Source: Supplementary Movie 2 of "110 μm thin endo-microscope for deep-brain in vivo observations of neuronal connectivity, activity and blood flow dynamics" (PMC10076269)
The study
The authors build a laser-scanning endo-microscope from a single hair-thin multimode optical fibre, insert it into the brains of living, anaesthetised mice, and test what it can image there.

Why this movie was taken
It tests time-lapse volume imaging at sub-cellular scale. The mouse is a cross of floxed Ai6 with ChAT-IRES-Cre, so cholinergic neurones express the fluorescent protein ZsGreen (green), which the authors say may accumulate in lysosomes. The field is described as lying within a single cholinergic neurone in the amygdala, viewed sideways from the fibre. Nine parallel planes, 15 to 35 µm from the probe tip and 2.5 µm apart, are shown first as a stack in 3-D view and, by the end, side by side; which end is nearest the probe is not stated. Such stacks are typically taken at about 0.15 Hz; this movie's own timing is not given. Scale bar 10 µm (printed as "10 mm" in the file description, presumably an error).

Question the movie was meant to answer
How is the ZsGreen signal distributed within the neurone across depth, and does that distribution change over time?

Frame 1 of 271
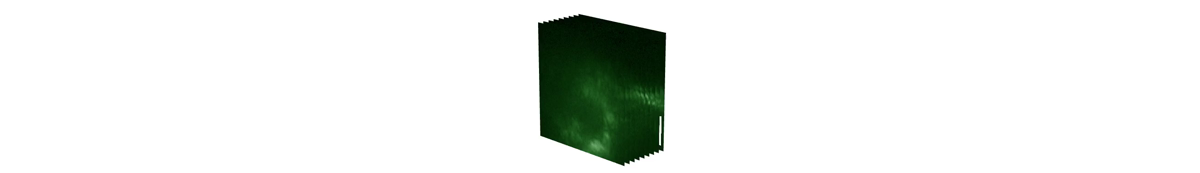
A cholinergic neurone in the amygdala of a living, anaesthetised mouse is carrying ZsGreen unevenly through the volume being sampled. In this cross, Cre made under the ChAT gene's control removes a stop sequence ahead of ZsGreen, so the reporter permanently marks cells that have expressed ChAT, the enzyme that makes acetylcholine. It reports cell identity and where the protein sits, not firing or transmitter release. ZsGreen is a tetramer that degrades slowly and tends to clump, and the authors suggest it may build up in lysosomes. In other neurones, lysosomes digest worn-out material, often gather near the nucleus, and travel along microtubules on kinesin and dynein, pausing often. Repeated stacks can therefore test whether ZsGreen-rich compartments stay put or shift.

At this moment the outermost visible plane shows a weak, diffuse signal with brighter, irregular patches partly surrounding a dimmer area, while much of the rest of the plane is nearly dark. The patches are probably ZsGreen-rich cytoplasm or clustered lysosomes, and the dim area could be the nucleus, but out-of-focus light blurs the boundaries and no organelle marker is present. The other planes are mostly hidden, so neither depth distribution nor movement can be judged yet.

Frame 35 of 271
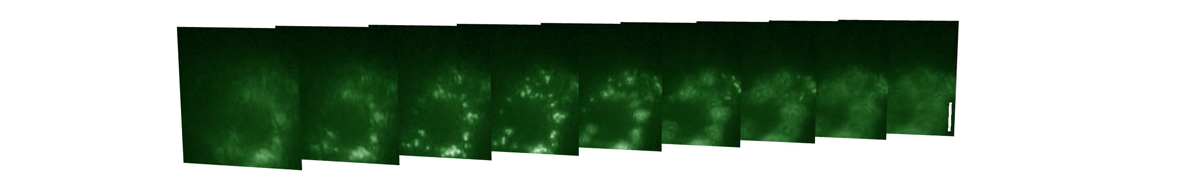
The neurone concentrates ZsGreen in many small, separate compartments around a signal-poor core, a layout that appears now because the display has fanned the planes apart, not because the cell rearranged. In the third to fifth planes, sharp puncta roughly 1–2 µm across, single or clustered, partly ring a dim region close to 10 µm wide. Puncta of this size and crowding fit ZsGreen held in lysosomes, though protein aggregates could look similar. The dim core recurs at matching positions through several planes, which strengthens the case for a nucleus: a tetramer of about 100 kDa would pass poorly through nuclear pores.

The patches I noted in the outermost plane line up with puncta deeper in the stack, so they are probably mostly their out-of-focus light. Toward the opposite end, puncta give way to broader patches and then diffuse signal over the area beside and across the core, perhaps cytoplasm capping the nucleus, or again blur. Organelle movement cannot yet be judged.

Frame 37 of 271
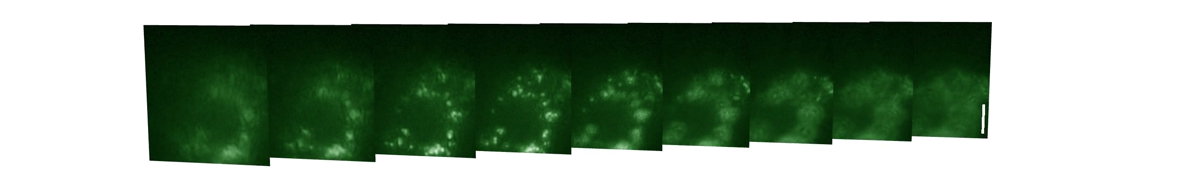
The neurone's ZsGreen-rich compartments keep the same arrangement over these two frames because a single stack is being held and turned; the planes shift only in the display. The puncta around the dim core in the third to fifth planes keep their relative positions and clustering, as they must in one stack, so this says nothing about whether the organelles are at rest.

Depth adds more. In the sixth and seventh planes, small sharp puncta appear along the cell's upper side, away from the core, so the compartments are not confined to one level and probably follow cytoplasm that slants through the volume. The large, rounded patches beside the core in these planes line up with puncta clusters in the fourth. That makes out-of-focus light a likelier source for those patches than the cytoplasmic cap I suggested earlier, although some diffuse cytoplasmic ZsGreen could still contribute.

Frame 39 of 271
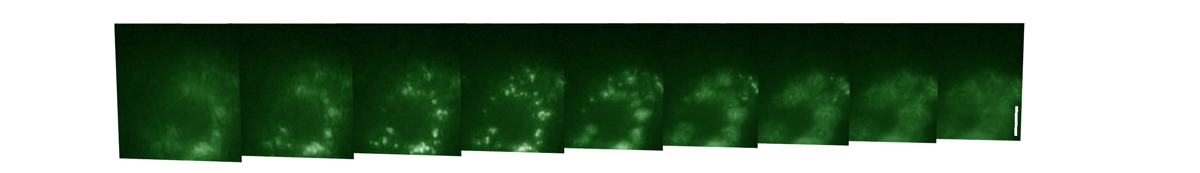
The neurone shows no redistribution of ZsGreen here because the same stack is still on view: the puncta keep the same spacing and clusters around the core, and the apparent displacement is the planes swinging toward a face-on view. Vesicles hauled steadily by motors at the roughly 1 µm/s known from other neurones would change neighbours between stacks several seconds apart, but no second stack has been shown, so motility is untested.

The flatter view makes the core's depth easier to judge. It stays dim from about the second plane to the sixth, roughly 10 µm, close to its width, as expected of a rounded nucleus, although blur makes its upper and lower limits uncertain. Some rounded patches beside it in the sixth plane look ring-like, and they lie over sharp clusters in the fourth. This favours defocused puncta over large, hollow vesicles.

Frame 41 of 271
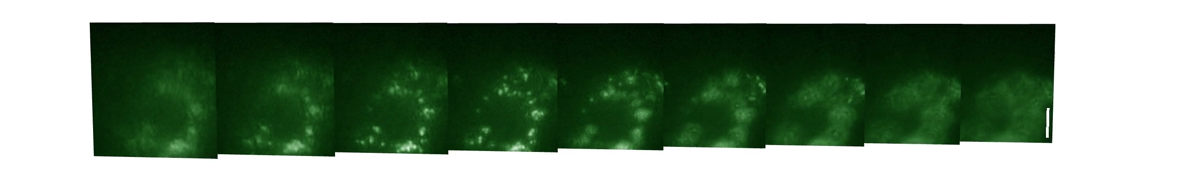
The neurone's ZsGreen-rich compartments stay where they were because the held stack is only turning: the same clusters flank the core in the third to fifth planes, and the small puncta on the cell's far side persist in the sixth and seventh. No interval between stacks has been shown, so nothing can be said about movement.

The wider view revises the core's depth: a weaker dim area continues into the seventh plane and perhaps the eighth, so my limit at the sixth, and the near-spherical shape I drew from it, were too firm. A nucleus may extend deeper, or defocus may be stretching its shadow. In the ninth plane, diffuse signal ends along a sloping border, with dark tissue beyond. That border is probably the edge of the cell body against unlabelled neuropil, though without a membrane marker it could simply be where ZsGreen-rich cytoplasm stops. A few faint specks near the side there could be deeper compartments or defocused neighbours.

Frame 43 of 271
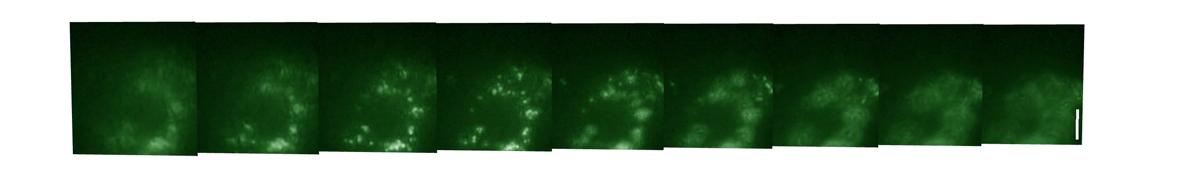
The neurone still shows the same single stack, so its unchanged ZsGreen pattern carries no information about motility. The clusters beside the core keep their neighbours as the planes turn further toward the viewer. In the ninth plane, the sloping border, the faint specks and a short oblique streak near the side also hold the same relative positions, but noise would repeat equally well in one held stack. Those specks could therefore be real compartments, defocused light from puncta at another depth, or noise.

A faint dim area may also reach the lower part of the ninth plane. From the second plane to the ninth is about 17 µm, well beyond the core's width of nearly 10 µm. A nucleus could be elongated along this axis, but a shadow stretched by defocus is probably the simpler reading, so the core's depth remains unsettled.

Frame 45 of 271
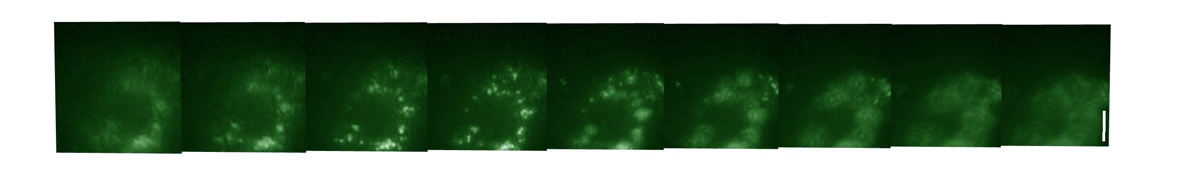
The neurone's compartments keep their positions because the held stack is only turning, but the flatter planes let the sparser ones be read.

A few small compartments lie apart from the main group. In the fifth and sixth planes, a punctum sits several micrometres beyond the crowded cytoplasm, on the opposite flank, where diffuse signal is weak. It is sharpest in the sixth, and its recurrence in neighbouring planes makes a real object likelier than noise. It could be a ZsGreen-filled lysosome in a thin process or in a dim part of this cell body, or belong to another labelled cell. The first two would fit lysosomes also occupying dendrites, as in other neurones (PMC8932522), but no connection to the soma is visible. If it lies within this soma, the sloping border marks where ZsGreen-rich cytoplasm thins rather than the membrane.

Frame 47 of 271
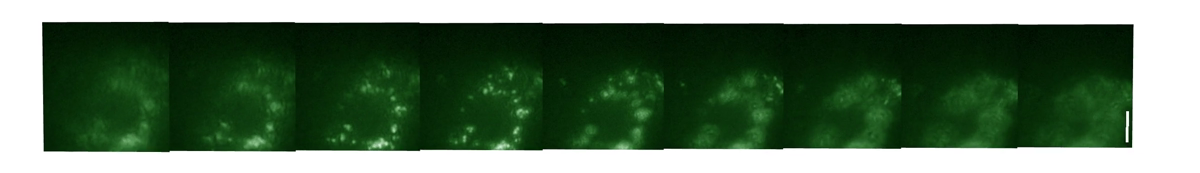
The neurone is still shown in one held stack, now almost face-on, so the fixed puncta around the core and the isolated one on the opposite flank do not test whether the organelles rest.

The neurone's labelled cytoplasm probably continues beyond the sampled volume, because bright puncta run up to the field's lower and side borders. The ring of compartments is therefore cut off, and their total number and the cell's full outline are unknown.

The specks and streak in the ninth plane sit at about the same place near the side border as the sharp puncta in the sixth and seventh. This favours defocused light from those puncta over separate deeper compartments, though a weakly labelled organelle at that level remains possible.

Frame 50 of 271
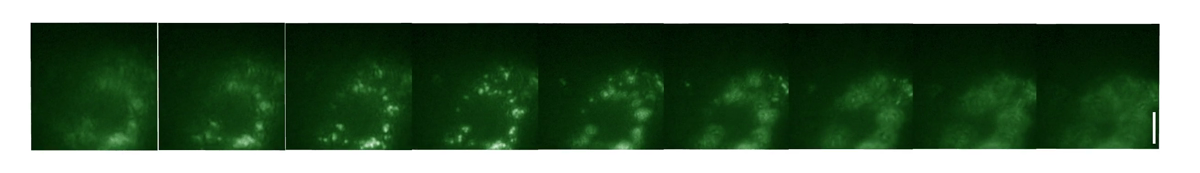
The neurone's compartments are again the same held stack, so the unchanged clusters around the core, the isolated punctum and the faint marks in the ninth plane say nothing about resting organelles.

With the planes now easier to compare, the compartments trace a tilted belt. Those on the lower side of the core are sharpest in the third and fourth planes, those above it in the fourth and fifth, and those on the far side in the sixth and seventh. Part of this tilt could come from imaging planes that are not perfectly flat. No plane shows sharp puncta crossing the core's face, as might be expected if a nucleus ended inside the volume under a crowded layer of lysosomes. The nucleus may extend beyond the sampled depth, or the lysosomes may gather mainly around its flanks. Blur in the end planes could also hide small compartments there.

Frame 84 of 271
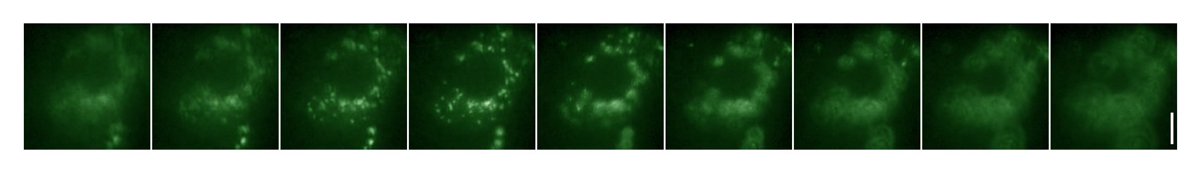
The whole cell body shifts about 12–13 µm across the sampled volume, its core and most surrounding ZsGreen-rich compartments moving together in every plane. The first stack is held until about frame 55; new stacks then replace it every four frames, each blended into the next. The drift is fastest at once, about 3 µm per stack, and falls steadily to under 1 µm. Motors move organelles individually, so this coherent, decaying shift probably reflects brain tissue relaxing around the fibre, or a repositioned field. It is not cell migration.

The shift brings in cytoplasm that the field's edge had cut off: a broad, punctate band now nearly closes the ring around the core. The isolated punctum keeps its line and moves with the tissue. One bright compartment in the fourth and fifth planes does not: it slips sideways from the end of the arc above the core, about 1 µm per stack, until it stands apart. Organelle transport or local shear could do this.

A short column of puncta also enters beyond the band, sharpest around the third plane. It could be lysosomes in a dendrite of this neurone or in a neighbouring labelled cell; no connection is visible.

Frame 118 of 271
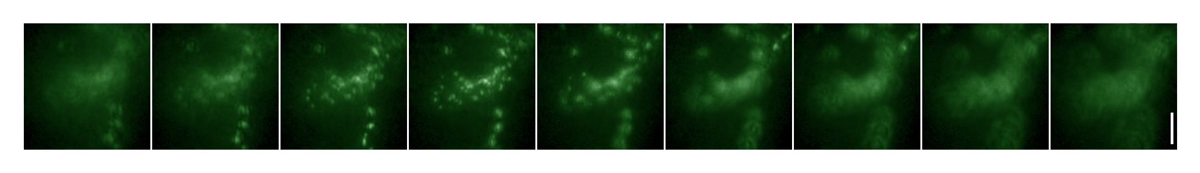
The neurone keeps sliding through the sampled volume, by roughly 5–7 µm, but not quite as a rigid whole. The column of puncta beyond the soma travels the same way, and its member nearest the soma moves about 1 µm further than the next, so the column is being stretched as well as carried. The planes of sharpest focus barely change, which suggests little movement in depth. Tissue drift probably still dominates.

Within that drift, the ZsGreen-rich arc beside the core opens from a C toward an oblique band. The isolated punctum of the sixth plane moves straight with the tissue to the field's edge. The brighter compartment that had parted from the arc goes its own way, about 5 µm sideways but only 2–3 µm along the drift. At the typical stack rate that is near 0.1 µm/s at first, slowing as the drift slows. Uneven deformation of the soma fits this gradual pace, though slow organelle transport is possible.

More of the column has entered, now a single file over 10 µm long. This strengthens the case for lysosomes in a narrow process, although moving together does not prove it belongs to this neurone.

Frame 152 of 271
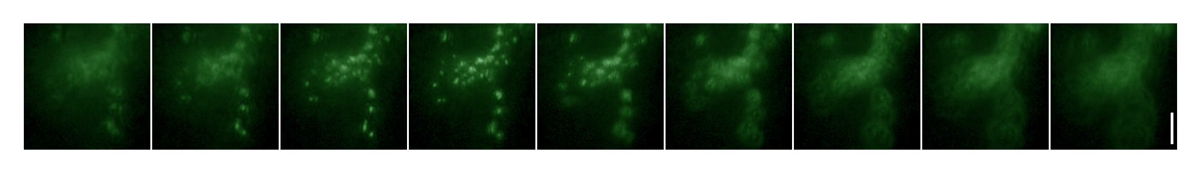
The neurone's drift through the sampled volume is slowing but has not stopped: the column beyond the soma moves about 5–6 µm, with steps of about 0.5 µm per stack by the end. The bright compartment that had parted from the arc now travels nearly the same way, lagging by 1–2 µm with little sideways motion, which fits tissue relaxing unevenly around the fibre.

Some ZsGreen-rich compartments do move on their own. Late in the interval, where no puncta had been, one appears about 2 µm beyond the soma's lower edge and in the next stack lies about 3 µm further out; a second then joins it. Neighbouring puncta shift by less than 1 µm per stack. Steps this long fit lysosomes running outward on microtubules, perhaps into a process base, although identity between stacks is inferred and organelles coming into focus could mimic it.

Within the soma, the bright crescent against the core becomes a shorter, thicker wedge whose puncta are more spread out, and a chain of puncta stands out along the core's flank. The column lengthens only slightly, so the soma may be deforming or turning. The puncta beyond the core's upper side leave the field, a loss of coverage, not of compartments.

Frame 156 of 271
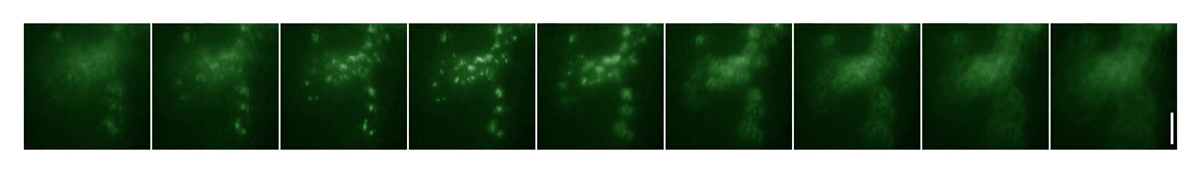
The neurone goes on drifting at about its earlier pace: this interval is a single step from one stack to the next. The column beyond the soma and most of the soma's puncta move about 0.4–0.8 µm and keep their neighbours, and the bright compartment on the opposite flank moves even less. The two puncta that emerged below the soma stay outside it, now resting or moving slowly. With only one step shown, this cannot separate paused transport from a quiet moment in tissue deformation.

The background brightens in every plane by a similar amount, including areas without labelled structures, while the brightest puncta barely change. ZsGreen leaking from lysosomes should instead fill the soma and dim its puncta, so a change in background light or display contrast is likelier. A faint patch on the soma's flank in the fifth plane loses contrast, as does the emerged pair at matching positions in the third. The patch is probably defocused light from that pair, and the raised background may account for much of its fading.

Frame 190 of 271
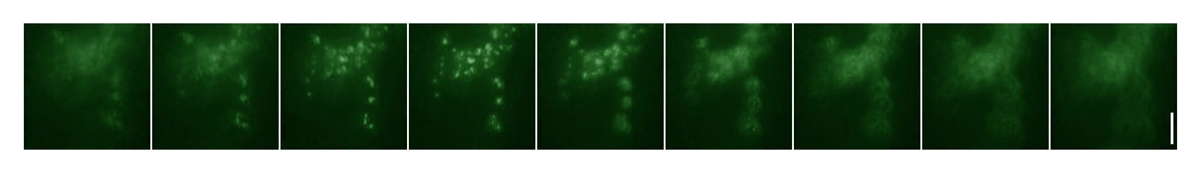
The neurone's drift keeps slowing, from about 0.4 to 0.2 µm per stack, while its parts move unequally. The column's member nearest the soma moves about 3.5 µm in the earlier direction and its far end about 2 µm, so the column stretches by roughly 1.5 µm. The bright compartment on the opposite flank stays within about 1 µm of its place and even moves slightly back. Meanwhile the compact wedge loosens, and its puncta form a more open cup around the dim core. This gradual, graded movement is probably the soma and its surroundings stretching or turning as tissue creeps around the fibre.

One change is too abrupt for that. At the first new stack, the inner of the two puncta that had emerged below the soma vanishes and one of similar brightness appears about 5 µm nearer, at the soma's edge, while its partner stays put. If it is the same compartment, it went back toward the soma at 0.8 µm/s or more at the typical stack rate. Lysosomes in other neurones reverse in this way (PMC6669925), although the match is inferred.

The column's main puncta stay in single file, though the group at its far end changes shape slightly. Sharp focus remains in the third to fifth planes, so large movement in depth is unlikely.

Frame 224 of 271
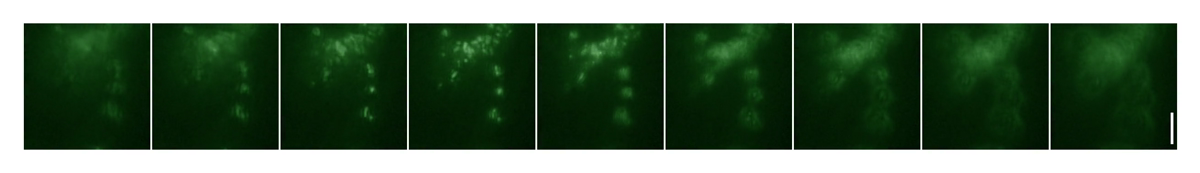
The neurone carries one ZsGreen-rich compartment into its soma while the tissue is almost still. Early in the interval a punctum that had kept its place on the soma's lower flank advances about 3.5 µm in one stack, then in shorter steps with a pause, covering 7–8 µm over four stacks before merging with the soma's cluster. Neighbouring puncta shift by about 1 µm or less. A stepwise run past stationary neighbours fits a lysosome on a microtubule, in other neurones a stop-and-go, two-way journey (PMC6669925), and tissue creep does not explain it.

Later the drift quickens unevenly, up to about 1 µm per stack; the column moves 2.5–4 µm and the bright compartment on the opposite flank almost 3 µm, mostly late.

As it does, a bright compartment at the soma's lower edge disappears, and one of matching brightness appears 3–4 µm out, against the drift, in the next stack. It forms most of an oblique trail in the fourth and fifth planes, along roughly the line the earlier arrivals took, probably the base of a process. Its identity is inferred, but the adjacent column made no such jump. Within the soma, the cup closes into an oblique band with smeared puncta, to which motion during scanning may contribute.

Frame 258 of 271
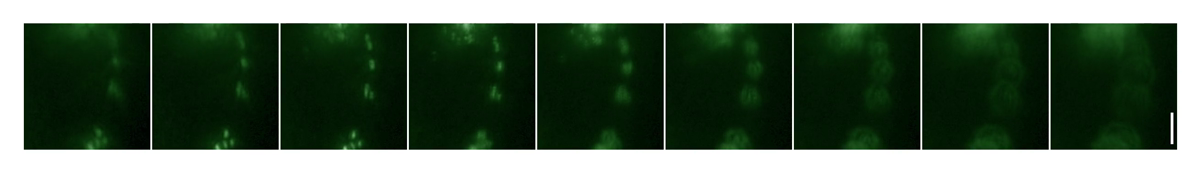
The neurone keeps sliding through the sampled volume, about twice as far as last time but in uneven steps of roughly 0.4 to 1.4 µm per stack. The column moves about 7–8 µm, its main puncta staying in single file and stretching apart by only about 1 µm, so tissue creep still accounts for most of the motion. Much of the soma, with its core and the bright compartment on the opposite flank, leaves the field, so the fading there is mainly lost coverage, not lost ZsGreen.

The bright compartment in the oblique trail behaves differently. It stays out for several stacks, drifting with the tissue, then lies about 3.7 µm nearer the soma in a single stack, with the column moving less than 1 µm, and rejoins the soma's band. Its brightness is unchanged, so this looks like the same organelle going out and back along one line, as two-way motor transport would give. The fainter specks left behind keep drifting and dim while the column stays sharp, so general bleaching is unlikely. The trail therefore probably marks a process or its base.

A new cluster enters beyond the column's far end, sharpest in the first three planes and drifting the same way. It may mark lysosomes farther along a process or another labelled cell; the dark gap between them leaves this unsettled.

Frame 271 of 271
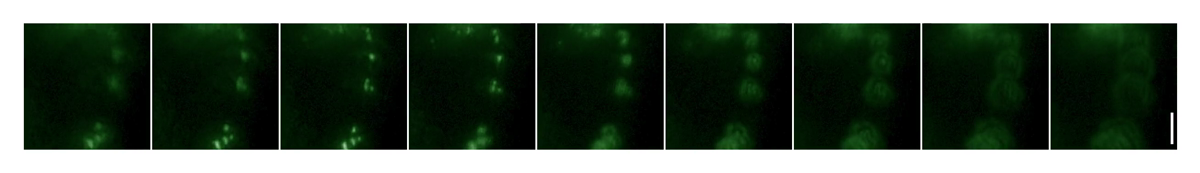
The neurone keeps sliding past the fibre, now more slowly, carrying the column and the cluster beyond it some 2 µm in the same direction. The gaps between the column's main puncta stay nearly constant, so this looks like tissue creep, with no visible transport of separate lysosomes in this interval. Only the soma's edge remains in view. Areas without labelled structures darken to nothing while the column's puncta stay bright, which argues against bleaching and fits less stray light or a lower display background.

Sharp focus steps from the fourth and fifth planes at the soma's edge, to the third and fourth along the column, to about the second and third at the cluster. This does not show a slanting dendrite: each column punctum has itself come into focus in later planes as it crossed the field, and when it lay where the cluster lies now it was sharp at almost the same depth. A tilted imaging surface, or tissue sliding obliquely, would give the same steps. The column is still best read as lysosomes in one narrow process of unknown owner. In the deeper planes, its puncta widen steadily into concentric rings, strengthening the case for defocus over hollow vesicles.

ZsGreen thus stays compartmentalised throughout. Most change comes from tissue movement, but a few compartments below the soma probably travelled on their own.

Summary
The cholinergic neurone keeps ZsGreen, a lasting mark of ChAT-Cre history, mainly in puncta about 1–2 µm across, crowded around a dim, probably nuclear core. Puncta like these fit lysosomes, which digest worn-out material and often gather near the nucleus, though protein aggregates remain possible. To about frame 55 one stack is held while the display turns. New stacks then follow every four frames, blended into one another: about 55 in all, or some six minutes if the typical 0.15 Hz applies. The core and puncta shift about 12 µm by frame 84, fastest at first, and a column of puncta enters beyond the soma. The drift slows without a stop until about frame 210, then quickens, until by 271 only the soma's edge remains, with the column and a further cluster. Tissue creep around the fibre or a repositioned field explains most of this. Within it, a few compartments below the soma leave, rest or return in steps their neighbours do not share (frames 136–160, 188–204 and 216–240), probably lysosome transport.

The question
The movie largely answers the question. For depth, frames 41 and 50 show puncta sharpest in the third to fifth planes, around a dim core, with some at the sixth and seventh. Diffuse signal in the end planes is largely defocused light, so the core's limits and any dim cytoplasmic ZsGreen are uncertain. Over time the distribution within the field does change, mostly because the neurone moves through it and its soma deforms. Individual compartments also appear to move: steps of 3–5 µm between stacks, or at least 0.5–0.8 µm/s at the typical rate, while neighbours shift about 1 µm or less. Matches between stacks are inferred, exact timing is not given, and crowded puncta inside the soma cannot be followed. Frames 1–55 cannot test stability.

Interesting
A bright compartment appears 3–4 µm outside the soma, stays for several stacks and returns along the same oblique line (frames 216–240); another runs 7–8 µm to the soma (188–204). In other neurones lysosomes move both ways along dendrites and stall and reverse (PMC6669925). Confidence: fairly high for independent movement, moderate for motor transport of lysosomes. Faster, time-stamped stacks with a LAMP1 label, repeated after death to remove active transport, would test this.

The soma's puncta change spacing, the column stretches by a few micrometres, and one bright compartment slides gradually sideways off the arc above the core (frames 76–120). The tissue may deform unevenly, or that compartment may be slowly transported. Confidence: moderate for deformation. A nuclear and membrane reference would separate these.

The column stays in single file throughout. It could be lysosomes in a dendrite. Its apparent slant cannot be trusted, because each punctum's focal plane changes as it crosses the field. Confidence: moderate for a narrow process, low for this neurone's. A membrane or whole-cell fill would test both.

The core excludes puncta, and its dim area spans more depth than its width (frames 41–50). It could be an elongated nucleus, or a rounded one with a defocused shadow. Confidence: fairly high for a nucleus, low for its shape. A nuclear marker and measured axial blur would decide.

